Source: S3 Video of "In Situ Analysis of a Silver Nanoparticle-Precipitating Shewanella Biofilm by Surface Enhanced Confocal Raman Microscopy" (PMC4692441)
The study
The authors seal Shewanella oneidensis MR-1, a bacterium able to pass respiratory electrons to solids outside the cell, in a thin chamber (25-40 µm of suspension in minimal medium with lactate, kept without oxygen) around a painted patch of cured Ag/AgCl ink. They follow the same chamber for weeks with light microscopy and confocal Raman microscopy.

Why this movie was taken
It is one of four bright-field videos of the system, taken 1, 6, 9 and 35 days after sealing; this is day 9. Single view, 20× objective, no stain or fluorescent marker, no genetic change stated; contrast comes only from transmitted light being absorbed or scattered, and the blue tint is not a marker. The large dark area on the left is the Ag/AgCl patch; the brighter area to its right is the chamber beside it. The file has 15 frames; the frame interval is not stated, and there is no printed clock or scale bar.

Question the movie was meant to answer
At this age, what can be seen in bright field beside the patch, how is it distributed, and does anything move or change during the clip?

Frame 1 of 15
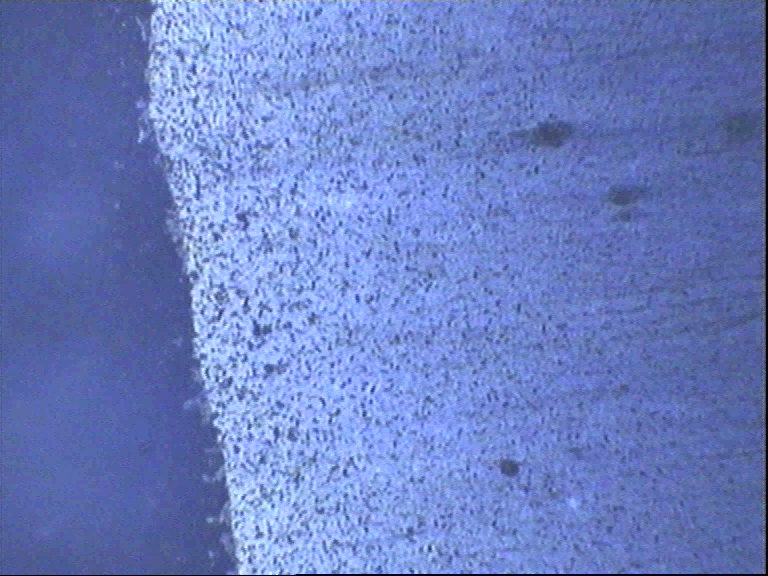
The system is an oxygen-free film of *Shewanella oneidensis* sealed beside a solid that could serve as its electron acceptor. The cells oxidise lactate; in other work, their electrons pass through inner-membrane CymA and the MtrCAB/OmcA cytochromes to the cell surface, then to solids by contact or through secreted flavins. Here AgCl could accept them, becoming silver metal and releasing chloride, though dissolved silver is also toxic. The experiment asks what this population and its products look like beside the patch after nine days, and whether anything still moves.

The chamber holds a crowded population of short, dark, often rod-like bodies, probably bacteria, singly or in small clusters. They look coarser and darker in a band along the patch and finer farther out, which may reflect larger or silver-bearing bodies near the source, although brighter light and focus there could exaggerate the difference. Unstained cells are normally faint, so deposited silver may add to their contrast, but bright field cannot identify it. Far from the patch lie a few larger, dark aggregates, cell clumps or mineral, among faint streaks running roughly away from the edge. Fine tufts fringe the patch itself. Motility and viability cannot be judged from one frame.

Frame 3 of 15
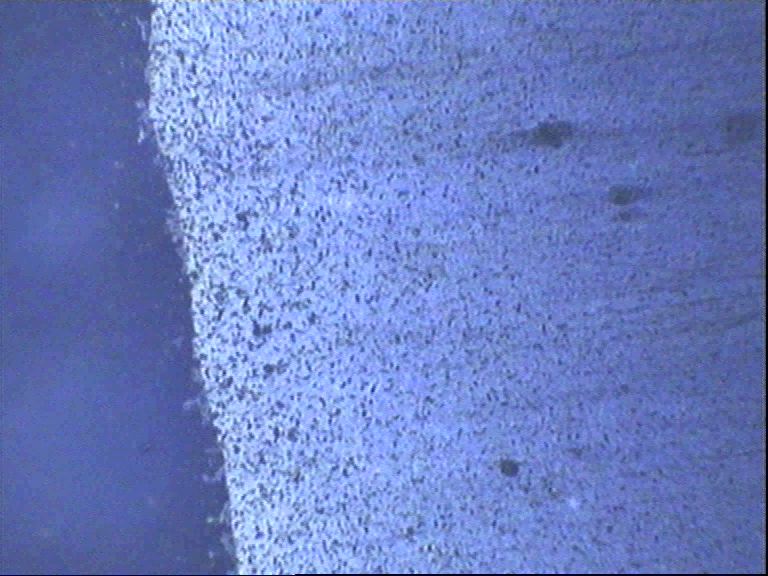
The population beside the patch is restless on the spot: many rods hold their place, but about one in five dark bodies shifts, tilts or changes outline over these frames by more than camera flicker explains. A rod at mid-distance swings crosswise to touch a fixed neighbour in frame 2 and is upright again in frame 3. Some nine rod-lengths from the patch, a dark body slides until it meets the one beside it. Close by, side-by-side pairs keep their spacing and tilt, as do the large aggregates, the streaks and the tufts on the patch edge.

Because neighbours stay still, focus or a moving stage cannot explain this. Free bacteria of micrometre size would drift away, so the moving bodies are probably loosely held, by one end or by flexible polymer, while the still ones are stuck more firmly. Brownian motion could drive the swings even in dead cells, and pili or a flagellum pulling on an anchored cell could do so in live ones. The unknown interval prevents a choice. I see no growth and no swimmer crossing the field, and movement alone does not report respiration.

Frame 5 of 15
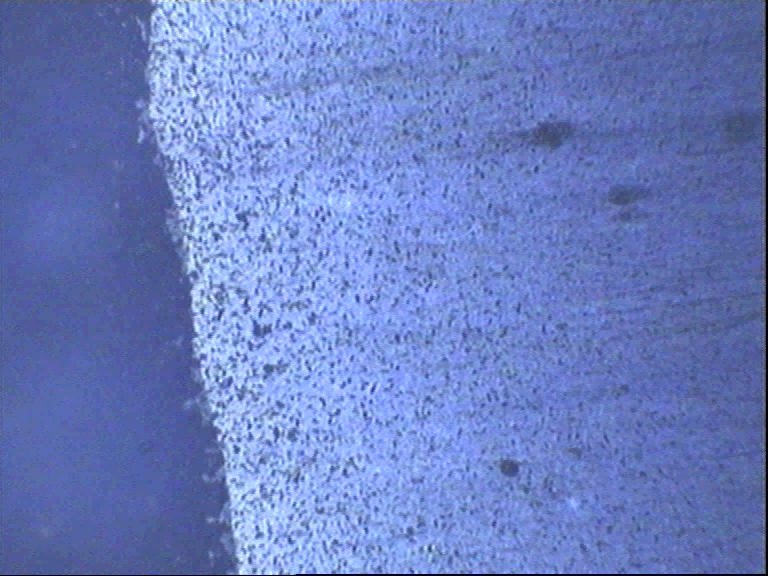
The population beside the patch keeps moving in place, with about a quarter of the dark bodies changing tilt or outline over this interval. Near the patch edge, a rod that stood upright leans over towards a neighbour. The body that had slid up to its neighbour draws back and turns crosswise. Far out, some thirty rod-lengths from the patch, another swings to a steeper tilt, so the movement is not confined to the edge. Fewer moving bodies can be detected there, but their fainter contrast would hide many. Such reversals, without travel, fit cells on a flexible tether better than swimmers or steady surface crawling. The large aggregates, the streaks and the tufts stay fixed, and I see no growth or shedding.

The largest aggregate tapers into a faint tail toward the patch, roughly in line with the nearby streaks. Since neither changes here, this alignment was probably set earlier, perhaps by flow as the chamber was filled or by material collecting along marks in the glass. Matrix laid down by the cells is possible too, but bright field cannot tell these apart.

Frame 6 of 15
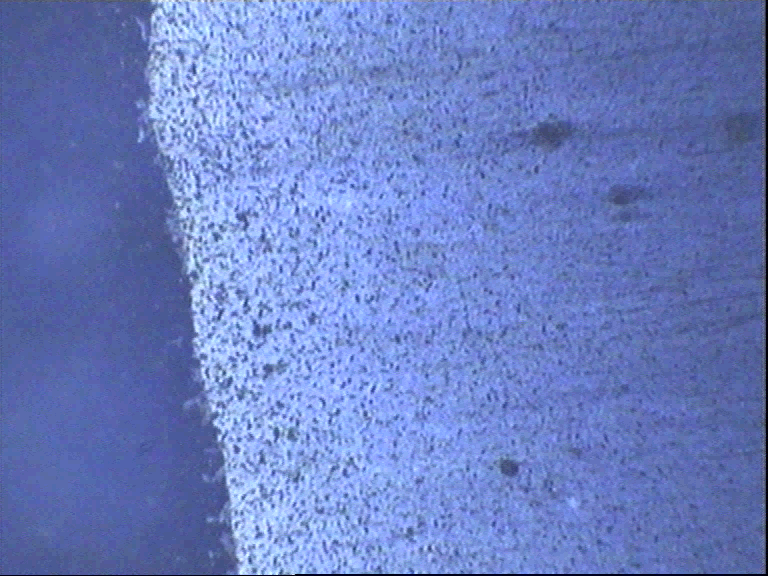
Part of the population beside the patch turns and regroups in a single frame step, while the rest stays locked. At mid-distance, the rod seen swinging earlier goes from upright to crosswise, bridging two fixed bodies. Between the patch and the compact round aggregate, two dark bodies that were joined side by side draw together into one denser clump. About one body in five changes visibly, whereas many isolated rods and the side-by-side group near the aggregate keep both position and tilt.

A bacterium tethered by one pole would swivel like this on its anchor, and one held along its length or embedded in matrix would not, so the layer probably holds cells attached with different firmness. In other work, bacteria adhering firmly to glass vibrate by only tens of nanometres, too little to see unaided [PMC5491521]. Swings approaching a body length therefore point to a loose hold. The two drawn-together bodies might be sticking to each other, but one could simply have turned over its neighbour. The large aggregates and the tufts hold their places. Respiration and silver deposition remain unresolved here.

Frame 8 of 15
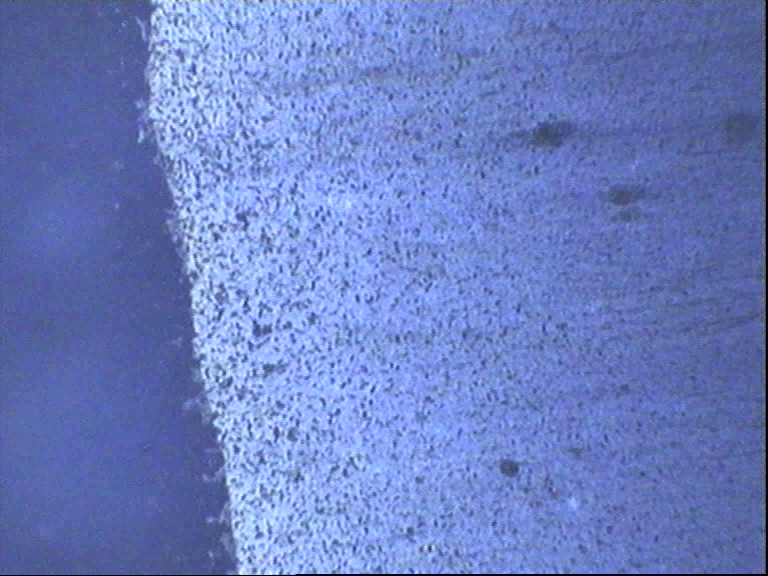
The population beside the patch continues to swing and shuffle without dispersing; about a quarter of the dark bodies change over this interval. Near the compact round aggregate, a rod turns from a steep tilt to crosswise while the side-by-side pair next to it does not move. About three rod-lengths off the patch, a small dark body passes from one side of a fixed neighbour to the other. The tufts and the large aggregates stay put.

In other work, *Shewanella* swims faster near a mineral that can take its electrons, reverses more often and touches it briefly before leaving [PMC5789149]. I can follow no such long runs at the patch edge here, only short local movements. The visible bodies have probably passed from free exploration to attachment, though some still have slack to turn. Whether those turns are powered or Brownian is open, and fast or faint swimmers could be missed at this unknown frame interval.

The compact aggregate keeps its outline, with no obvious cleared zone around it and no neighbours seen joining it. It is therefore not visibly gathering cells now; whether it began as a cell clump or mineral remains open.

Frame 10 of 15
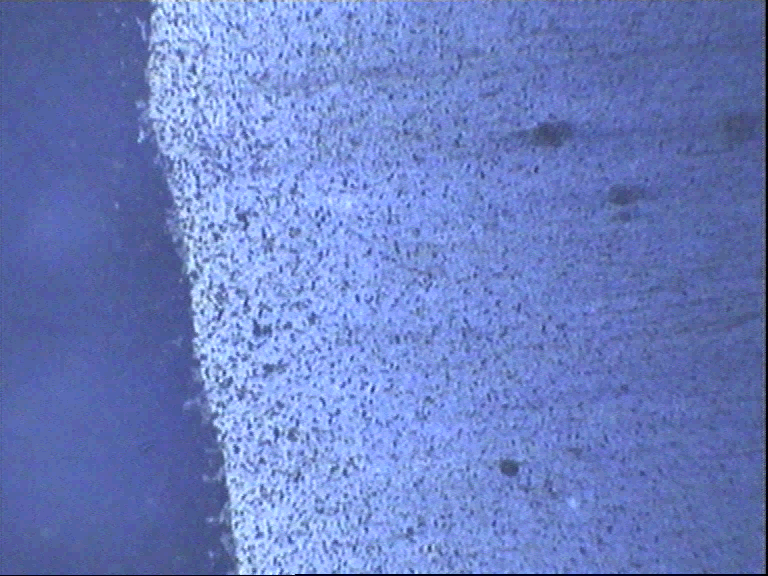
The population beside the patch goes on rearranging locally, with about a quarter of the dark bodies changing tilt or outline. At mid-distance, the restless rod sweeps through an oblique position and ends upright, on the far side of where it began, having crossed roughly a body length between fixed neighbours. Near the patch, the small body that passed its neighbour moves on a little and stands upright. The coarse fixed bodies, the tufts and the compact round aggregate keep their places, and I see no dissolution, growth or shedding.

The movements have no common direction: neighbours turn different ways and most come back, with no net migration toward the patch or away from it. Loosely held bodies would stream together if the fluid moved, so there is no sign of flow in the film. Lactate, secreted flavins and dissolved silver would then move mainly by diffusion, and a gradient of silver from the patch could persist. That might help explain the coarser, darker band along the edge, though uneven lighting could still exaggerate it. Lack of division is uninformative, because growth normally takes hours and this clip may be far shorter.

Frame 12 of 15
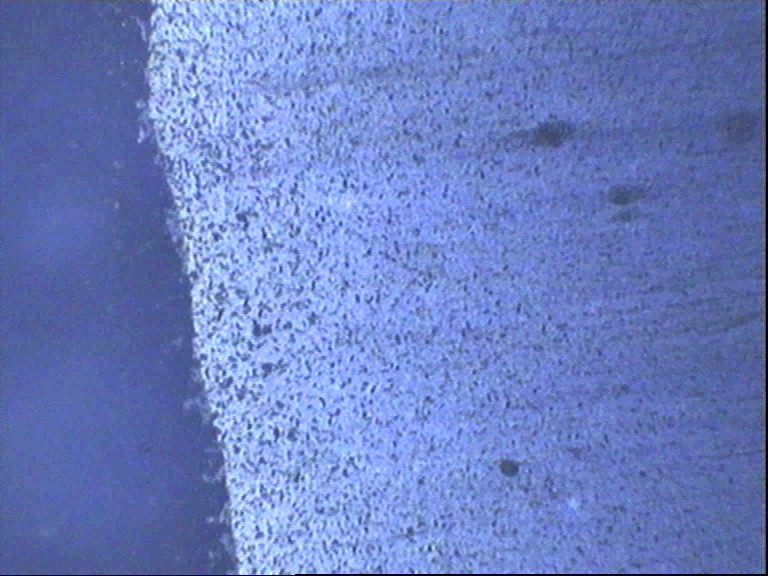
The population beside the patch shows one of its clearest turns: a rod near the compact aggregate, lying crosswise at first, swings until it is nearly parallel to the patch edge and stays there through frame 12. It darkens and sharpens as it turns, as a cell might when it comes flat into focus. The side-by-side pair next to it does not move, so this is the rod's own motion. Nearer the patch, the two drawn-together bodies stretch apart and close into a compact clump again. About a quarter of the dark bodies change over the interval. The compact aggregate and the small clumps near it keep their outlines and spacing.

Many of the resolvable rods from the patch to mid-distance lie roughly parallel to its edge, and so across the faint streaks rather than along them. If these are cells, filling flow along the streaks probably did not set their final tilt, because shear tends to turn free rods along the flow and some rods can still turn now. Crowding by neighbours, or the way they settled and attached, could give a shared tilt instead. The pattern is loose, though, and video sharpening could exaggerate it. It does not show that the cells sense the patch, and whether they are still respiring stays open.

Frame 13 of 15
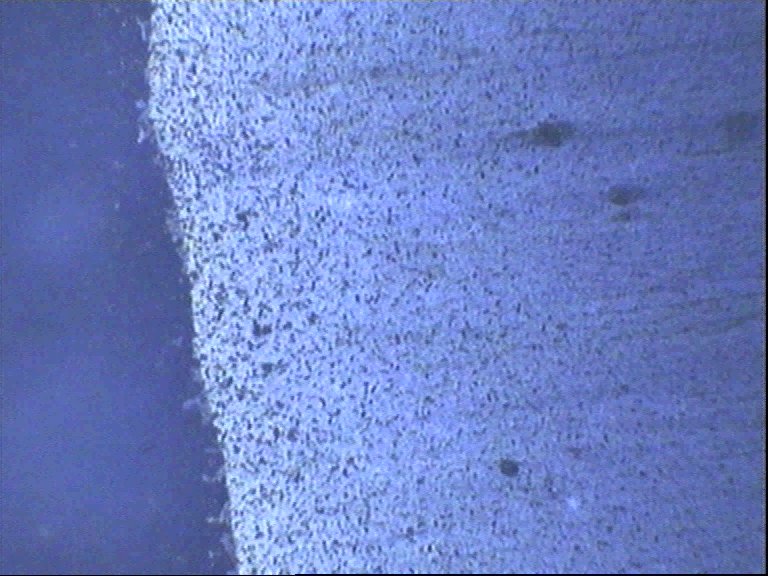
At mid-distance, a short, bent body that had only wavered beside a fixed, tilted rod now appears as a long thin rod, almost upright and nearly parallel to its neighbour. A cell standing partly on end could look like this when it tips flat onto the glass, or a second rod may have come into focus beside it; growth cannot produce such a change in one frame step. Near the compact aggregate, the rod that had swung parallel to the edge drops back toward crosswise, so that turn was not a permanent reorientation.

About one dark body in five changes over this single step. The side-by-side pair near the aggregate, the aggregate itself and its neighbouring clump keep their outlines, and the streaks farther out hold their contrast, so a general focus shift does not explain the moving rods. Some fine bodies still come and go without a path that can be followed; unattached cells crossing the focal depth of the 25-40 µm film could do this. The population thus still mixes firmly attached and loosely held bodies, with no sign of new matrix or silver.

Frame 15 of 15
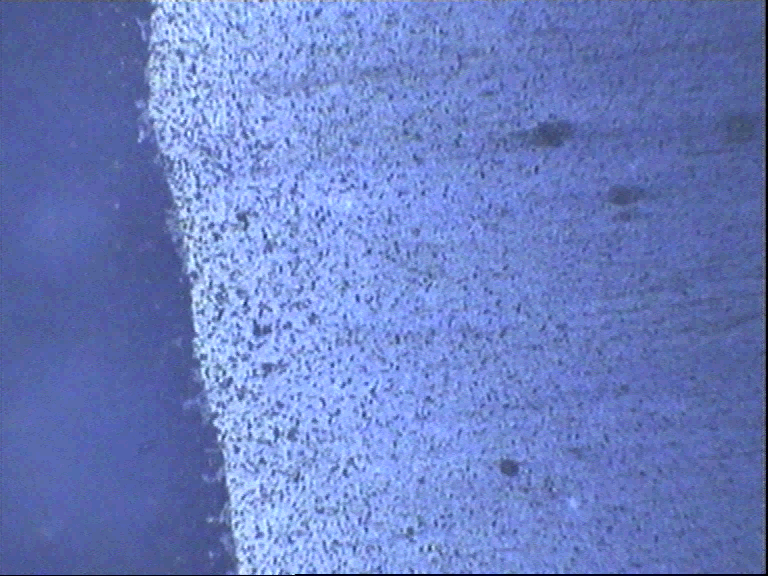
The population beside the patch ends the clip still moving in place. The long rod that appeared at mid-distance swings against its fixed neighbour in frame 14, and by frame 15 the two look like a bent V, leaving only a small dark dot where the rod's upper end had been. It may have been pulled or drifted into contact, and whether the two stick cannot be seen. Another restless rod turns nearby, and about a quarter of the dark bodies change over the interval. The tufts, streaks and large aggregates do not.

Over the whole clip, day nine therefore looks like a settled but lively layer, coarsest and darkest along the patch. About a third of the bodies differ between the first and last frames, yet almost none leaves its neighbourhood, and there is no common drift or growth. The main arrangement was built before filming, while single rods swing, tip and shuffle within it. The authors describe twitching of silver-bearing bacteria in their day-six clip, and similar twitching is the likely reading here. Brownian wobble of loosely held cells, live or dead, remains possible. A silver gradient from the patch could explain the band, but bright field alone cannot say whether electrons are still reaching the AgCl.

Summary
*Shewanella oneidensis* sealed without oxygen can oxidise lactate and, in other work, passes the electrons through surface cytochromes or secreted flavins to solids. Here AgCl could accept them, becoming silver metal and releasing chloride, but dissolved silver can also poison the cells. Bright field shows none of this chemistry directly. In frame 1, the chamber already holds a crowded layer of short, often rod-like bodies, coarsest and darkest along the patch and finer farther out, where a few aggregates lie among faint streaks. They are probably bacteria made visible by silver: the authors report cells invisible on day 1 that appeared by day 6 as they precipitated silver nanoparticles. From frame 1 to frame 15, the tufts, aggregates, streaks and many coarse bodies keep their places, but a large minority of bodies swing, tip or shuffle by up to about a body length. Examples are a mid-distance rod that turns repeatedly, a rod that swings near the compact aggregate in frames 10 to 13, and one that comes to rest against its neighbour in frames 13 to 15. The movement is local and mostly reversible, as expected of loosely held cells. The elapsed time is unknown.

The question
The movie answers it partly. Beside the patch lies a dense layer of dark bodies, covering about 18% of the area next to the edge and about 4% far out, with sparse aggregates and streaks farther out and tufts on the patch. Things do move: in each interval about a fifth to a quarter of the bodies change place, tilt or outline, and a third differ between frames 1 and 15. The same measure, set so that 1% of bodies pass in the day-35 clip, where almost nothing moves, gives about 41% over this clip and 12% on day 6, where the authors describe twitching. Moving bodies are found from the edge outward, most often in the nearer half, although faint contrast hides some farther out. No net drift, directed swimming, growth or shedding is resolved. The clip cannot show whether the motion is powered or Brownian, whether the bodies are alive, or whether electrons reach the AgCl. Fast or faint swimmers, and slow growth or deposition, could escape it.

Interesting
1. The bodies are coarsest and densest beside the patch, and cover near the edge is about three times that in the day-6 clip of the same field. Silver diffusing from the patch may be deposited on cells first where it is most concentrated. I am fairly sure of the pattern, though lighting and focus differ between days, and unsure of the cause. Electron microscopy with elemental analysis at set distances, beside killed-cell and cell-free chambers, would test this.

2. Restless rods swing beside neighbours that never move, and almost all this motion is gone by day 35. Firm and loose attachment may coexist on day 9, with cells later dying, losing energy or becoming locked in aggregates. I am confident of the movement, less sure of its driver: pili, a tethered flagellum or Brownian motion. Timed, faster imaging of live, killed and pilus- or flagellum-deficient cells, with a viability stain, would separate these.

3. The largest aggregate tapers toward the patch, roughly in line with nearby streaks, and both are recognisable on day 6 and day 35. They were therefore laid down early and are not products of this clip. Filling flow, marks in the glass or early matrix could align them. I am confident of their persistence, but the cause is a guess. Focus stacks, filming during filling, and matrix staining in chambers filled from another direction would help.

